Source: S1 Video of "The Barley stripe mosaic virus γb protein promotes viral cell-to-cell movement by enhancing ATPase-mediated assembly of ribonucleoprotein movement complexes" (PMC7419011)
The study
The authors infect Nicotiana benthamiana leaves with Barley stripe mosaic virus (BSMV), a plant RNA virus with three genomic RNAs (α, β, γ), by infiltrating Agrobacterium carrying plasmids that launch these RNAs. They ask which proteins the viral protein γb associates with, where it is found in the cell, and what it does during infection.

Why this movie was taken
It is part of a time course of γb localization in infected leaves. RNAγ carries GFP fused to the end of γb, so infected cells make γb-GFP (green). mCherry-HDEL (red) marks the endoplasmic reticulum (ER). Living leaf epidermal cells are filmed by time-lapse confocal microscopy about 2 days after infiltration. One merged panel, 185 frames; no clock is printed and the frame interval is not given. The scale bar at top right appears to read 20 µm.

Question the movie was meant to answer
Where is the γb-GFP signal in these cells relative to the ER marker, and how, if at all, does it change over time?

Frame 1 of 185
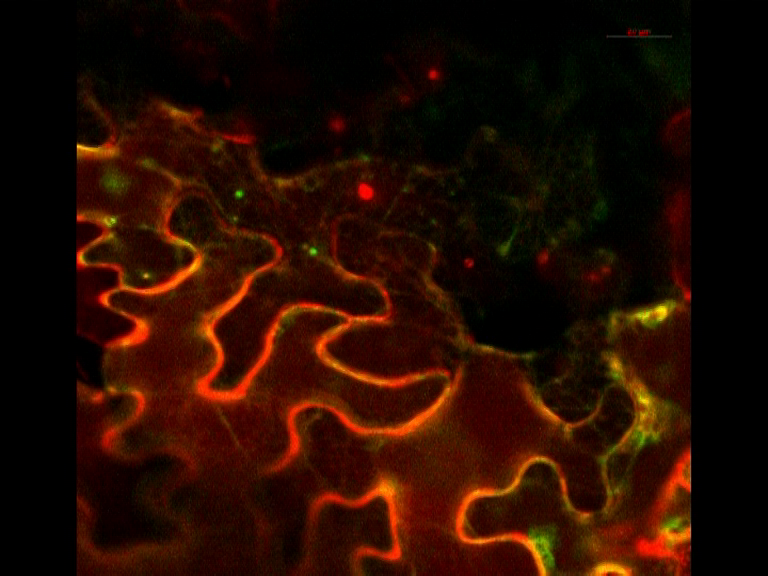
These are leaf pavement cells, locked together by lobed walls. In such cells a large vacuole usually presses the cytoplasm into a thin layer under the wall, joined by strands crossing the vacuole. The ER spreads through this layer as tubules and sheets, and ER and organelles normally move by myosin motors on actin. mCherry-HDEL is retained in the ER lumen by its retrieval signal. γb is a small multifunctional viral protein, known from other work to suppress RNA silencing and assist viral replication. The movie probes whether γb stays with the ER, gathers at fixed sites or travels.

The cells look intact, with mCherry-HDEL tracing their lobed margins. The faint mCherry inside them is probably marker that has reached the vacuole. γb-GFP overlaps the ER marker along many margins and is enriched in cytoplasmic patches in the cells at lower right. At upper right, where the optical section probably grazes the cortex, weak γb-GFP lies in a fine network that resembles cortical ER. Compact γb-GFP puncta in the upper-left cells are of two kinds: two carry little mCherry and could be γb assemblies or γb on small organelles, whereas those in the left lobe are also strong in mCherry and may be γb in dense ER-rich spots. The round mCherry-channel bodies are unidentified. One frame cannot show whether γb moves, and overlap at this resolution does not prove ER binding.

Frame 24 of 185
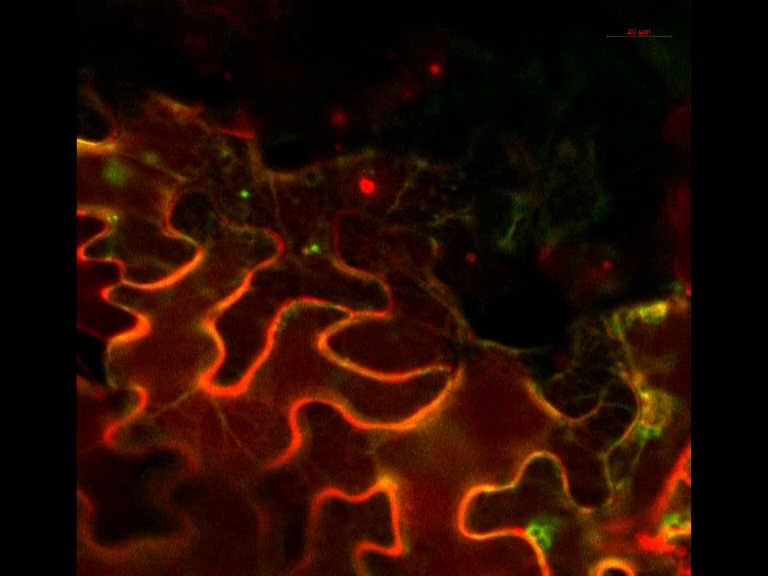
The cytoplasm of these infected cells is actively remodelling, and γb-GFP is carried along with the ER. In the lower-left cell, a second strand forms beside one already present and becomes clearer, joining the lobe tip to the neighbouring margin. It carries both γb-GFP and mCherry-HDEL, as do branched strands that emerge in the upper-middle cells. Actin-myosin activity probably pulls these strands into place, although a slight focus change could also reveal some of them. The lobed margins barely change, so the cells themselves hold their shape.

At lower right, the γb-GFP patches change outline, and one now shows dark gaps, as if cytoplasm enriched in γb surrounds unlabelled organelles or small vacuolar spaces. The puncta behave differently: one stays put, its neighbour beside the same lobe gaining contrast, another shifts only 1–2 µm, and one in the left lobe disappears, perhaps by leaving the focal plane. The slow puncta may be tethered, but no long-range transport is visible yet.

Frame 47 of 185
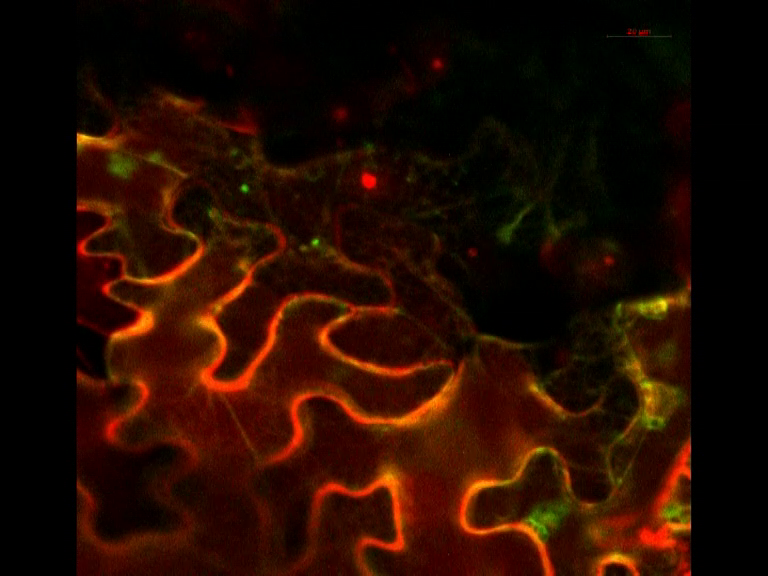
The transvacuolar strands keep remodelling, and γb-GFP moves with this cytoplasm. In the lower-left cell, the newer strand on one side of the lobe tip fades early, while the older one, running to the margin on the other side, straightens into a single taut line. Actin bundling or tension would do this, though strands can also tilt out of the section. Cytoplasm carrying both markers thickens along lobe margins in the upper-left cells, and the weak mesh at upper right rearranges into strands converging on γb-rich spots, probably as cortical cytoplasm streams.

The lower-right γb-GFP patch loses its gapped outline by mid-interval and spreads into the adjoining lobe, so it behaves like mobile cytoplasm rather than a fixed body.

The two main puncta persist and keep their place within the cell. Most of their shift is tissue drift, which carries the whole field about 1.6 µm; relative to the tissue, one only wobbles by up to 2 µm and the other holds still. Tethering remains plausible, and no punctum is seen travelling along the ER.

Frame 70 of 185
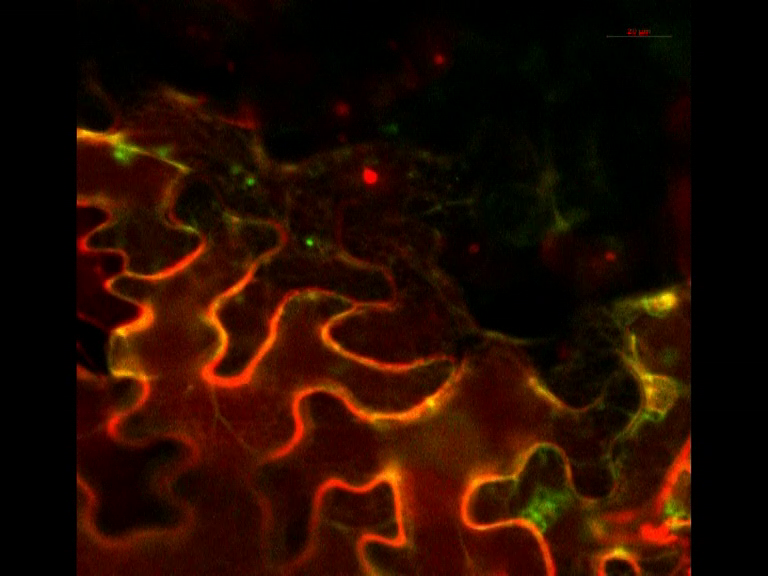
The cytoplasm keeps streaming and rebuilding its strands, carrying γb-GFP and the ER marker together. In the lower-left cell, the taut strand gives way first to separate segments and then to a branched strand, as expected if actin bundles detach, slide and rejoin. At the far left, cytoplasm rich in both markers gathers beside a lobe and then outlines a pale pocket between two lobes, probably by moving along the margin. A double-labelled clump in the upper-left cells lasts only briefly before dispersing or leaving focus.

The large γb-GFP patch at lower right stays at the same lobe base and regains a mesh-like texture with dark gaps. Its material therefore shifts locally within a persistent site, perhaps around plastids, where other work places BSMV replication (PMC12221039), though none are labelled here.

The two main puncta move about 1–3 µm in opposite directions relative to nearby structures, so drift does not explain this motion. They look locally confined rather than rigidly fixed. The small double-labelled body beside one of them behaves differently: it appears about 5 µm away at the lobe margin one frame later, then leaves view, so a γb spot rich in ER marker can move quickly while its ER-poor neighbour stays.

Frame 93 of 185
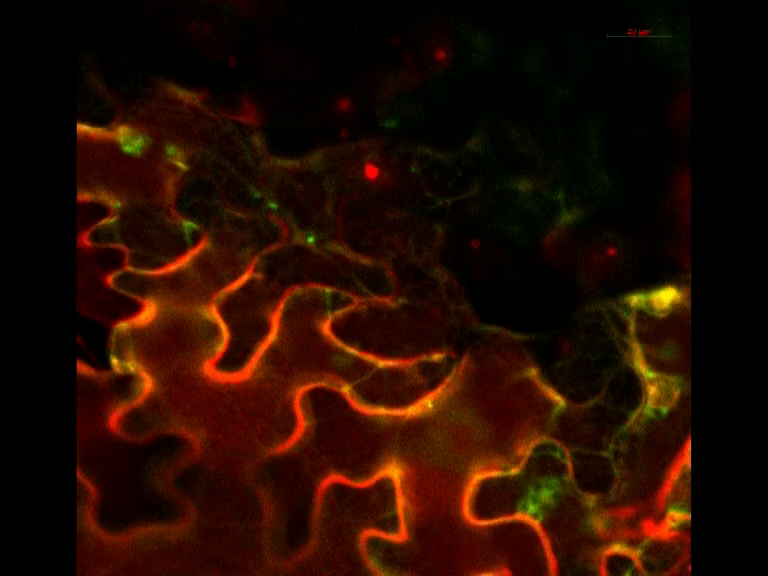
One γb-GFP punctum now leaves its site and travels, so the local confinement I inferred earlier was only temporary for this one. It stays put at first, then moves steadily about 10 µm toward the other main punctum, which barely shifts, so tissue drift cannot account for the run. A fainter γb-GFP spot moves with it, and by the end both lie on a fine strand that carries mCherry-HDEL, so the run follows a strand containing ER although the punctum itself holds little ER marker. This fits myosin-driven transport along actin beside the ER, movement with the ER itself, or carriage in streaming cytoplasm; the movie cannot separate these or identify any organelle beneath the spot.

In the central cells, a double-labelled swelling on one margin extends inward and bridges to the facing lobe within about 15 frames, apparently a new cytoplasmic strand. Another appears across a lobe below, while the branched strand at lower left fades. γb-GFP also gathers in a wedge beside an upper-left lobe. The large lower-right patch remains at its lobe base, so a persistent γb-rich site coexists with mobile cytoplasm and puncta.

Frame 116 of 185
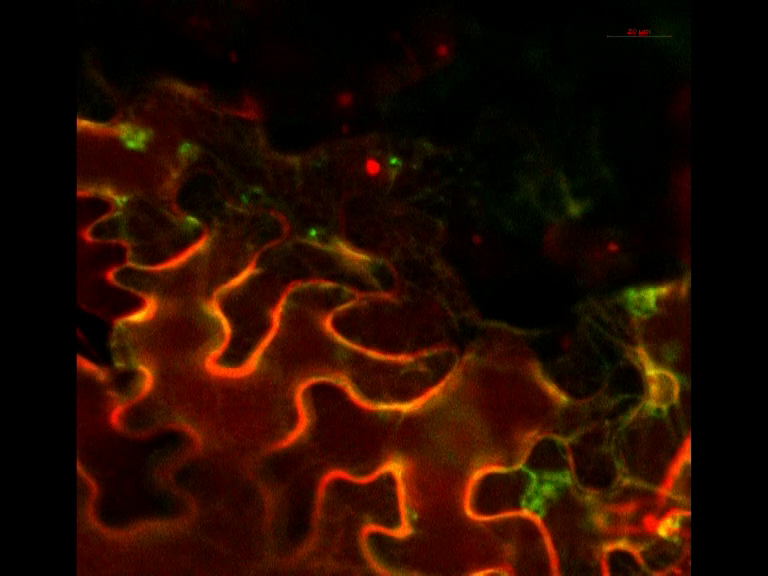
Transport of γb-GFP proves reversible and is not restricted to one punctum. The punctum that ran earlier advances another 5 µm or so along its double-labelled strand, pauses, then backs up about 11 µm past its fainter companion while dimming; its other neighbour stays put. Actin tracks of mixed polarity or a reversed local stream would explain this. In the upper cells a diffuse γb-GFP spot first creeps about 2 µm, then tightens and runs about 11 µm over the second half, meeting a short double-labelled strand beside a large mCherry-channel body that hardly moves. It is still moving as the interval ends, though rising focus may explain its brightening.

The central double-labelled bridge lasts about two-thirds of the interval, then vanishes within about four frames, leaving a fragment near one margin. The strand across the lobe below thickens and is then lost between consecutive frames. These strands probably snapped, retracted or tilted out of focus. Both markers accumulate along a margin nearby, as expected of redistributed cytoplasm.

At the far right, a mass rich in both markers partly gives way to a γb-rich meshwork with less mCherry, so γb does not simply mirror ER abundance. Below it, a double-labelled ring about 10 µm across with radiating strands could be cytoplasm around a nucleus. The lower-right γb patch keeps its site.

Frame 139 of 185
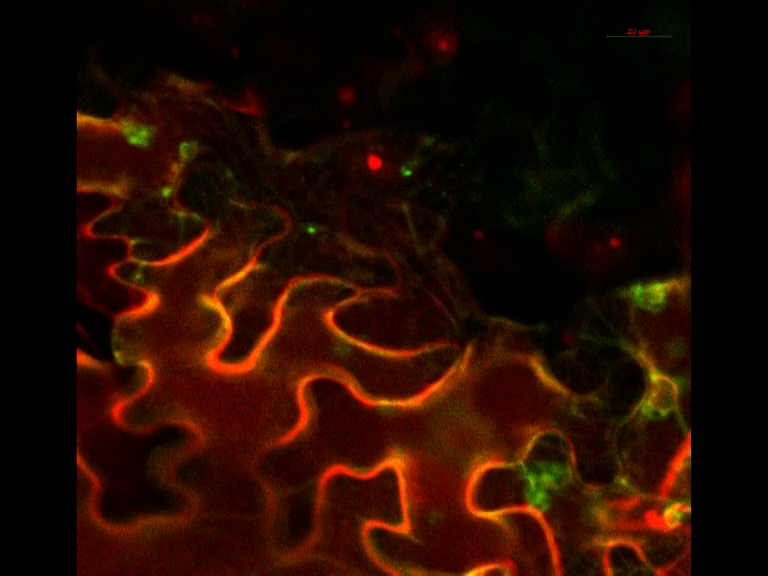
Bulk cytoplasm now streams past a γb-GFP punctum without carrying it along. In the upper-middle cells, a diffuse mass rich in both markers loosens and moves steadily about 35 µm toward a lobe margin, where it thins out by the end. γb-GFP and ER therefore travel together here, as in actomyosin-driven streaming. The compact punctum beside the path barely moves, so it is probably anchored, perhaps to cortical actin, the plasma membrane or a stationary organelle, unless it lies at a different depth from the stream.

Other puncta move on their own schedules. One in the left cells, at times a close pair, advances about 14 µm, mostly in the first two-thirds of the interval, then slows beside a margin; a strand carrying both γb-GFP and mCherry-HDEL lies ahead of it and leads to that margin. The punctum next to the large mCherry-channel body shifts about 6 µm early, to where double-labelled strands meet, and then pauses, continuing its stop-and-go behaviour. These runs again follow strands that contain ER, which also suits shared actin tracks.

The lower-right γb patch changes texture but keeps its lobe base, and the double-labelled ring at far right also persists.

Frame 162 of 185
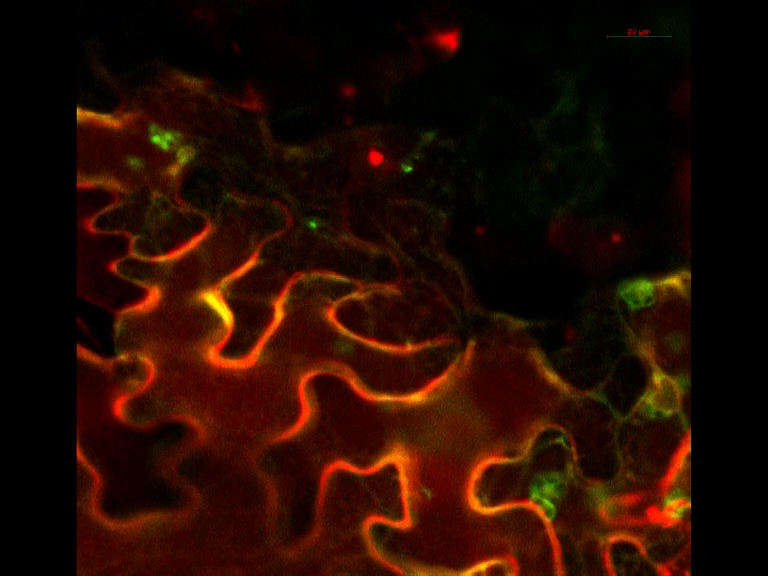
Cytoplasm carrying both γb-GFP and mCherry-HDEL now piles up against one lobe margin in the left-central cells. The deposit thickens and brightens, most quickly over the first half of the interval, and keeps filling as a compact wedge. A local accumulation of ER-rich cytoplasm is the simplest explanation, but mCherry is already near the top of the display range along this margin, so selective γb enrichment cannot be excluded; whether any γb enters the wall or plasmodesmata there cannot be seen.

In the upper-left cells, γb-rich clumps move in opposing directions. One shifts about 8 µm toward a nearly stationary neighbour. Another, the body that had run to the margin earlier, first climbs along that margin and brightens into several small spots, then turns away into the cell, ends about 14 µm from its start and dims. Neither drift nor a single uniform stream explains this; separate actin tracks or streams probably do. The two upper puncta stay paused.

The lower-right γb patch compacts near its lobe base and resolves into ring-like outlines, the clearest about 3.5–5 µm across, strengthening the idea that γb coats or surrounds unlabelled bodies, possibly plastids.

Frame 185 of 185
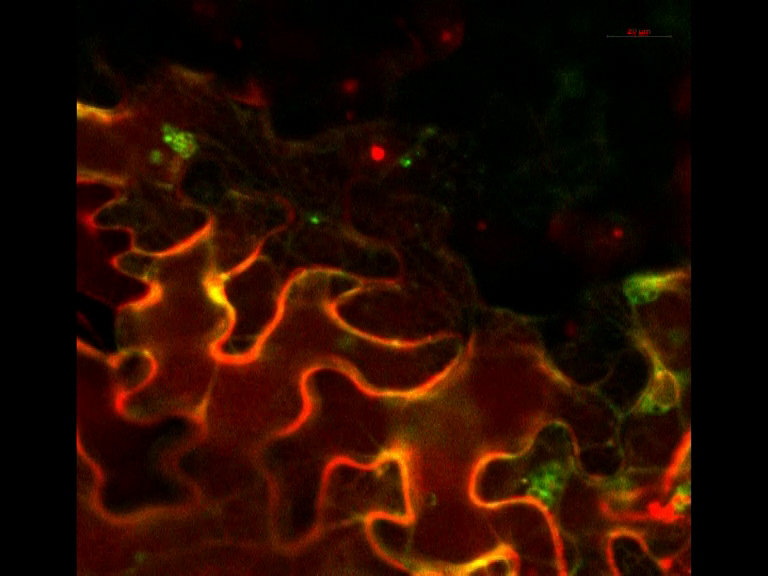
The cytoplasm is still being redistributed as the movie ends. The wedge against the left-central lobe margin keeps filling until about mid-interval, then narrows, but it remains about as full as when the interval began. It therefore fluctuates without having cleared, as a traffic pile-up of cytoplasm could, and a longer-lived γb deposit is not excluded. Nearby, a double-labelled strand emerges late between a lobe tip and the facing margin, with a broadened base, as expected if actin bundles draw cytoplasm across the vacuole.

In the upper-left cells, separate γb-rich clumps close up into one cluster of small rounded units, and a fainter spot moves about 6 µm toward it. γb probably coats or surrounds a group of organelles, perhaps plastids. The two upper puncta shift only with neighbouring structures, so they remain paused. The lower-right patch loosens but keeps its lobe base.

Across the movie, γb-GFP thus occupies both ER-rich streaming cytoplasm and ER-poor bodies that alternate between pausing and moving, some of them along strands that contain ER; passage between cells is never seen.

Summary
These infected pavement cells keep most of their cytoplasm, including the ER, in a thin layer under the wall and in strands crossing the vacuole. Actin and myosin probably stream and remodel it, though neither is labelled. The frame interval is unknown, so times are frame numbers.

The lobed cell outlines hold throughout while the tissue drifts about 12 µm in all. Strands carrying γb-GFP and mCherry-HDEL appear, tighten and disappear: one is taut at lower left by frame 47, a central bridge is present at 93 and gone by 116, and another is present at 185. A double-labelled mass streams about 35 µm between 116 and 139, and a wedge piles up against a lobe margin from 139, is fullest near 175 and is still there at the end.

ER-poor γb-GFP puncta alternate pauses with runs of about 10 µm, one between 70 and 93 and another between 93 and 116; the first then reverses. A third body runs about 14 µm between 116 and 139 and turns back. A γb-rich patch stays near one lower-right lobe base, changing texture, while upper-left clumps become a cluster of rounded units by 185.

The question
The movie answers this partly. γb-GFP occupies two settings. Much of it overlaps the ER marker along margins and strands (frames 1, 47, 93) and moves with ER-rich cytoplasm (116–185). The rest lies in puncta and patches, mostly with little mCherry-HDEL, some mobile and some staying put. The mobile puncta run along strands that do contain ER (70–139), so γb traffic follows ER-bearing tracks even where the spot itself is ER-poor; a few puncta in the left cells carry both markers. Its distribution is therefore dynamic, but these cells show no single progression from one site to another.

The overlap cannot show ER membrane binding, because cytosolic γb beside the ER would look similar, HDEL marks only the lumen, and ER and actin usually share strands. The movie does not identify the motor, the ER-poor bodies or plasmodesmata, and shows no passage between cells.

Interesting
1. The γb-rich patches resolve into rounded units and rings, the clearest about 3.5–5 µm across (162–185). γb may coat clustered plastids, which it is known to surround when viral RNAα and RNAγ are present (PMC12221039), or another organelle, or form aggregates through overexpression. The substructure is clear, its identity uncertain. Chlorophyll autofluorescence, plastid, peroxisome and nuclear markers, and a double-stranded RNA reporter would test this and any link to replication.

2. A punctum beside the streaming mass barely moves (116–139), while others stop, go and reverse (93–116). This suggests reversible anchoring and motion in both directions along shared tracks, with moderate confidence because depth could differ. Fast z-stacks with labelled actin and a plasmodesmal marker would locate the puncta; latrunculin B or dominant-negative myosin XI tails would test which movements need actomyosin.

3. Faint mCherry fills several cell interiors, apparently the vacuole. Overloaded HDEL retrieval, ER turnover or infection-related ER stress could deliver it there; out-of-focus ER could mimic it. Confidence is low. Uninfected and GFP-only controls, a tonoplast marker and lower marker expression would distinguish these.

